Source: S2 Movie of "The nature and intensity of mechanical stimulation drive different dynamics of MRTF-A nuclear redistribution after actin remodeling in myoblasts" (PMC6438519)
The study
The authors apply local forces (magnetic tweezers) or global stretch to cultured C2C12 mouse myoblasts, and follow the actin cytoskeleton and the location of MRTF-A, a transcription cofactor that binds monomeric actin.

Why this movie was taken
It belongs to the magnetic tweezers experiments. A 4.5 µm superparamagnetic bead coated with fibronectin is attached to the cell and pulled by an electromagnet tip about 280 µm away. In this protocol a force of about 1 nN is applied for 125 s and released for 125 s, six times, about 25 min in total. Red is LifeAct-mCherry, a marker of filamentous actin; these cells also co-express MRTF-A-GFP, which is not shown here. Single panel, live imaging, 60x oil objective. The printed clock runs from 0 to 22 min over 7 frames; scale bar 20 µm. A thin arrow is drawn at the lower end of the cell in the first frame; it probably marks the bead, but the paper does not say so.

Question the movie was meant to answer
Does the distribution of filamentous actin in the cell change during repeated local pulling, and if so where and when?

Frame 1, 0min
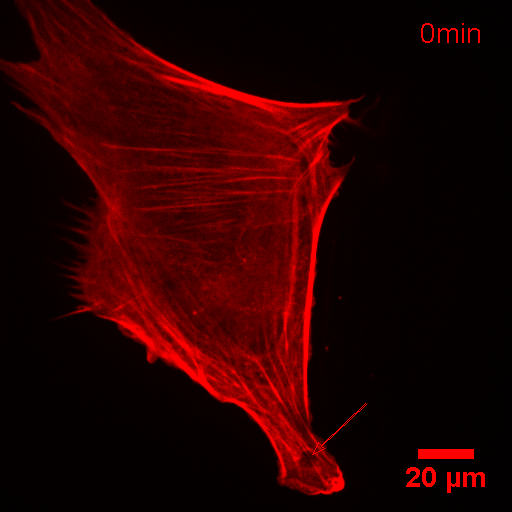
This C2C12 myoblast is already under its own tension before the pulling has had time to act. LifeAct-mCherry marks thick actin bundles along its inward-curved edges, which span the corners where the cell is presumably anchored; such concave edges are typical of myosin-driven contraction held by adhesions. Thinner stress fibres cross the cell body, and others converge into the narrow extension marked by the arrow. Its tip has a bright, actin-rich rim, probably a small ruffle. Fine spikes along one flank could be filopodia or retraction fibres. The central region has only a dim meshwork, with a faint curved outline that may be the edge of the nucleus.

The fibronectin bead should engage integrins, which connect through talin and vinculin to actin. In other cells, force on this link strengthens adhesions and promotes filament assembly through RhoA, formins and myosin. Assembly draws on monomeric actin, freeing MRTF-A to enter the nucleus and, with SRF, switch on cytoskeletal genes.

The test is whether repeated pulls of about 1 nN change actin only near the bead, probably at the small dark spot by the arrow tip, or also far away, around the nucleus. LifeAct reports filaments, so monomer levels and MRTF-A location cannot be read here.

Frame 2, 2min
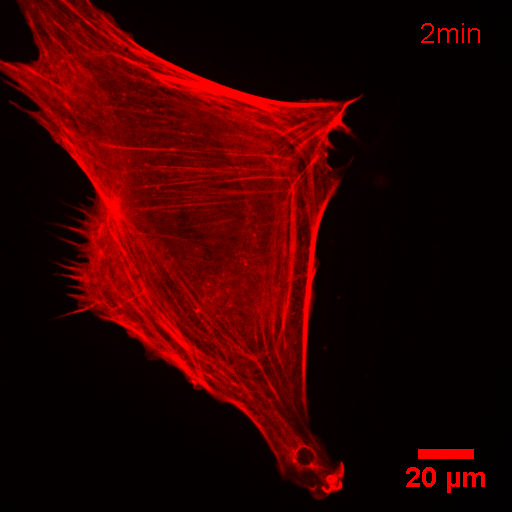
The myoblast now shows an actin shell around the bead, whereas its apparent strengthening far from the bead is less secure. LifeAct outlines a closed ring at the arrow site, around a dark core of about 5.5 µm, close enough to the 4.5 µm bead to support that being the bead. Integrins clustered on its fibronectin coat probably recruit this actin, either as a force-reinforced adhesion or as a phagocytic-like cup. The dark spot was already there at 0 min, so focus may add to the ring's sudden appearance. The ruffle at the extension's tip has collapsed into bright curled folds.

Tens of micrometres away, the node on the concave flank is at least 70% brighter, fibres fan from it toward the bead-bearing extension, and the opposite edge bundle looks broader. Tension carried along bundles, or RhoA-driven contraction, could do this. But the whole half of the cell away from the bead brightens in a smooth gradient, and the flank spikes, soft at 0 min, sharpen with it, while the transverse stress fibres hardly change. A shifted, slightly tilted focal plane fits this pattern at least as well, and without an unpulled control, spontaneous remodelling remains possible.

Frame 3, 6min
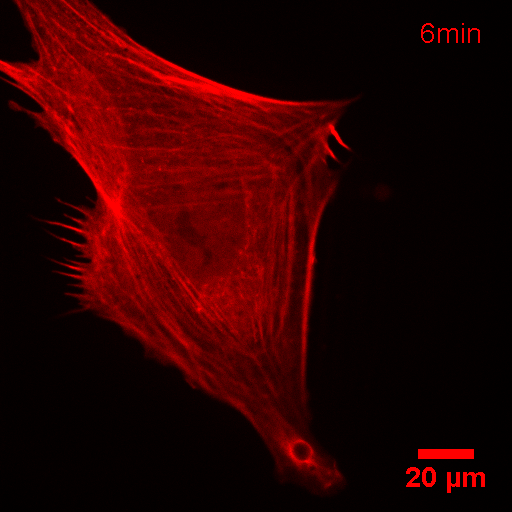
The myoblast keeps actin around the bead while thinner actin nearby fades. The LifeAct ring holds its brightness and looks thicker on one side, although its surroundings dim by about 15% and the ruffle at the extension's tip has faded to a diffuse patch. The ring now lies about 2 µm nearer the cell body, although the actin node on the concave flank has barely moved. The integrin-actin link has probably coupled the bead to rearward actin flow, though the magnet may also have moved it, since its direction is unknown.

The edge bundle nearest the bead's side has lost about a third of its signal and many fibres toward the bead look softer, but the flank node stays nearly as bright as at 2 min. The nucleus is clearer, with dark patches that are probably nucleoli and a punctate actin border, and the meshwork on its bead-facing side is about 10% brighter. In other cells, mechanical stimuli trigger brief perinuclear actin assembly by the formin INF2 (PMC5140269). Here, blurred basal fibres alongside a sharper nucleus suggest a higher focal plane, which could also alter the ring; net redistribution remains unproven.

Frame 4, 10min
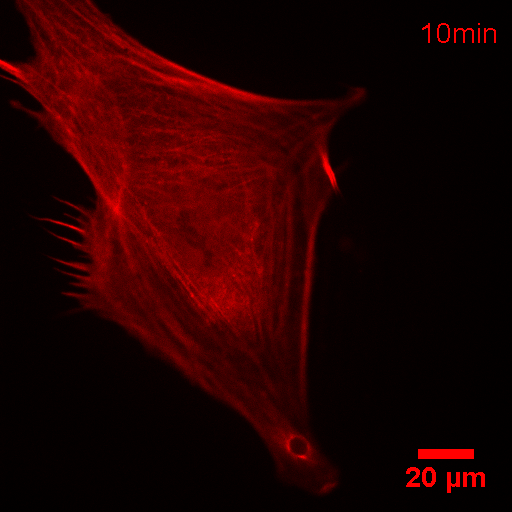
The myoblast's actin now looks weighted toward the nucleus, but only because the signal elsewhere has fallen. LifeAct in the bead-facing meshwork and over the nucleus stays within about 2% of its 6 min level, while the cell as a whole drops by about a fifth and the flank node and near edge bundle by more than a quarter. New perinuclear assembly is therefore not shown. Long transverse fibres near the nucleus have given way to shorter, wavy, crossing filaments, which could mean relaxed or disassembled stress fibres. A higher focal plane is the simpler reading: it would show apical actin over the nucleus, keep the thick perinuclear cytoplasm in view and blur the thin edges, as the widened edge bundle suggests. Calcium-triggered INF2 assembly moves actin from cortex to nucleus in other cells, but largely spares stress fibres (PMC5140269).

The bead's ring has thinned and dimmed along with its surroundings, yet it has moved about 2 µm farther toward the cell body, consistent with continued rearward coupling.

At the corner opposite the flank spikes, the separate strands and gaps have been replaced by one bright, thick bundle along a smoother margin. Myosin or the withdrawing membrane probably gathered them, so peripheral actin is not simply being lost everywhere.

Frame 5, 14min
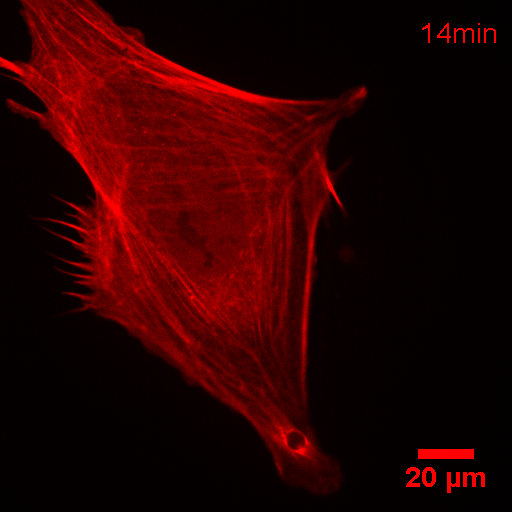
The myoblast's tensed, peripheral actin pattern is back in view, so the perinuclear weighting at 10 min was not a lasting redistribution. The concave edge bundles, the flank node and its fibres toward the bead have brightened by roughly a third and sharpened, which also rules out bleaching as the cause of the earlier dimming. The meshwork on the nucleus's bead-facing side falls by only about 3%, so actin has not visibly drained from nucleus to edge. Over the nucleus, straighter transverse fibres replace the wavy, crossing filaments. Renewed myosin-driven bundling could do this within 4 min, but brightening all around the periphery with almost no perinuclear change is what a return to a more basal focal plane would give. If the clock starts with the first pull, both frames fall within force-on periods, so a simple on/off response is unlikely.

At the bead, actin now flanks a less even ring, which has moved another 2.5 µm or so toward the cell body, the steadiest trend so far. The tip has lost its bright fold, leaving a diffuse, rounded lamella. At the opposite corner, the thick bundle now projects as a spike beyond the cell margin, probably by extension or as a retraction fibre.

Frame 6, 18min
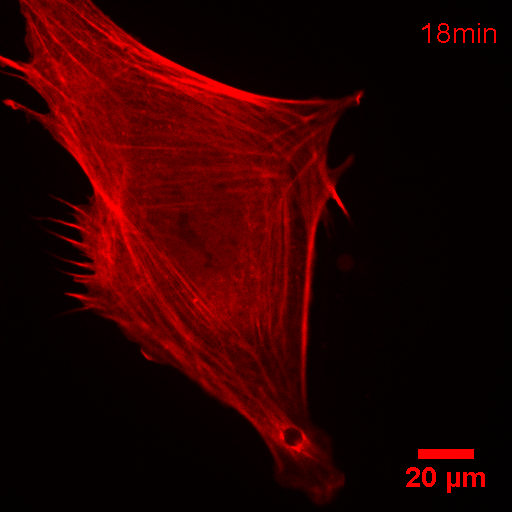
The myoblast has held its tensed, peripheral actin pattern through another pull cycle, while remodelling continues mainly at its margins. LifeAct keeps the flank node, concave edge bundles and fibres toward the bead in place. Transverse fibres over the nucleus stand out again, many along the same lines as at 0 min, so the originals probably persisted outside the focal plane rather than being dismantled and rebuilt. The meshwork on the nucleus's bead-facing side is almost unchanged, giving no sign of further perinuclear accumulation.

The bead has moved nearly 2 µm farther toward the cell body, with bright actin flanking its ring in line with the extension's fibres. Adhesion-coupled rearward flow probably carries it. Beyond it, the tip lamella has advanced about 3.5 µm and ruffled again, so the tip is not simply retracting; Rac-driven assembly could explain this.

Other corners have narrowed into tapered processes. The one beside the spike has drawn back about 2 µm and carries a curled, actin-rich tip, which suggests local retraction. If the clock starts with the first pull, every frame so far falls in force-on periods, so release-phase recovery would go unseen.

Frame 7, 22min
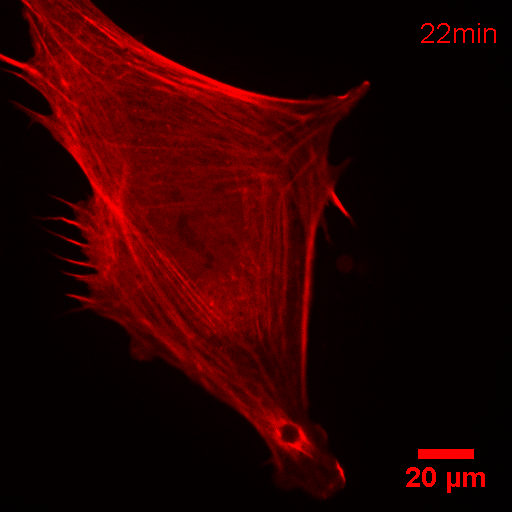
The myoblast is rebuilding actin near the bead and at its margins, while most of its contractile framework holds. LifeAct is about 10% brighter in the bead's ring and brighter in the fibres flanking it, and the bead has moved just over 1 µm toward the cell body, its smallest step since 2 min, while the flank spikes stay put. This supports continued but slower adhesion-coupled rearward flow, though magnetic pull could contribute. Beyond it, the tip has made a bright ruffled edge without advancing, probably by Rac and Arp2/3-driven assembly.

The corner that had drawn back with a curled tip has now re-extended by about 3.5 µm, ending beyond its 14 min position, so its retraction was brief. At the neighbouring spike, actin has faded at the base but remains along the shaft.

The meshwork on the nucleus's bead-facing side is unchanged within about 1%, although a transverse fibre over the nucleus has weakened. The flank spikes are sharp, but they were just as sharp at 10 min when the bundles near the bead were blurred, so they cannot exclude a focus change. Bead-associated actin thus persists, whereas net perinuclear change is not established; without an unpulled control, force dependence remains unproven.

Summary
C2C12 myoblasts balance myosin-driven tension in actin bundles against integrin adhesions. A fibronectin bead probably connects to this network through integrins, talin and vinculin, so pulling can be passed along existing fibres or trigger filament assembly.

At 0 min the cell already had taut, concave edge bundles and transverse stress fibres. By 2 min, LifeAct-marked actin ringed the probable bead, and the flank node with the whole half of the cell away from the bead looked brighter. At 6 min the nucleus and its bordering meshwork became clearer while bundles near the bead faded. At 10 min the edges dimmed further, the meshwork kept its level, and wavy filaments replaced many transverse fibres in view. By 14 min the peripheral, tensed pattern had returned, and by 18 min transverse fibres lay along their original lines. At 22 min actin around the bead had strengthened and the meshwork was unchanged.

The bead moved toward the cell body throughout, while the tip repeatedly ruffled. The main framework and cell shape persisted.

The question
Partly. The clearest redistribution is local: actin rings the bead by 2 min and stays to 22 min, although its shape and brightness vary, and margins beyond it ruffle. At a distance, the apparent changes are not secure. The perinuclear meshwork rises only about 10% from 2 to 6 min and then stays within about 8% of that level; its prominence at 10 min comes from dimming elsewhere, which reverses by 14 min.

That recovery rules out bleaching alone, but a focal plane that rises to 10 min and then partly returns would explain most of the distant changes, including the smooth brightening at 2 min. With one cell, no unpulled control, no clear pre-force baseline and sparse sampling, the movie cannot show that force caused these changes or separate pull from release. Perinuclear assembly that lasts only a few minutes, as in other mechanically stimulated cells (PMC5140269), could fall between frames.

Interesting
1. The bead travels about 9 µm toward the cell body from 2 to 22 min, roughly 0.45 µm/min or 7 nm/s, while the nucleolus-like patches and flank spikes barely move. This is slower than polylysine beads on 3T3 lamellipodia, mostly 30 to 70 nm/s (PMC5299216), so slow flow in the extension or contraction of its fibres may carry it; magnetic pull is also possible. Confidence in the motion is high, in the mechanism low to moderate. Test unpulled beads, reversed magnet direction, blebbistatin and non-integrin coatings.

2. Separate strands at one corner at 6 min are replaced by a single thick bundle by 10 min and a projecting spike by 14 min. Retracting membrane may have zipped retraction fibres together, or myosin may have bundled them. Confidence in the change is high, in the cause low. Test with faster imaging, a membrane marker, and myosin and paxillin reporters.

3. Straight transverse fibres give way to wavy filaments at 10 min, straighter fibres return by 14 min, and by 18 min many follow the same lines as at 0 min. A different focal layer at 10 min is the likeliest explanation; brief loss of tension and re-tensioning of the same fibres is possible. Confidence is moderate for focus, low for tension. Test with z-stacks, traction force microscopy, a RhoA sensor and laser cutting of fibres.

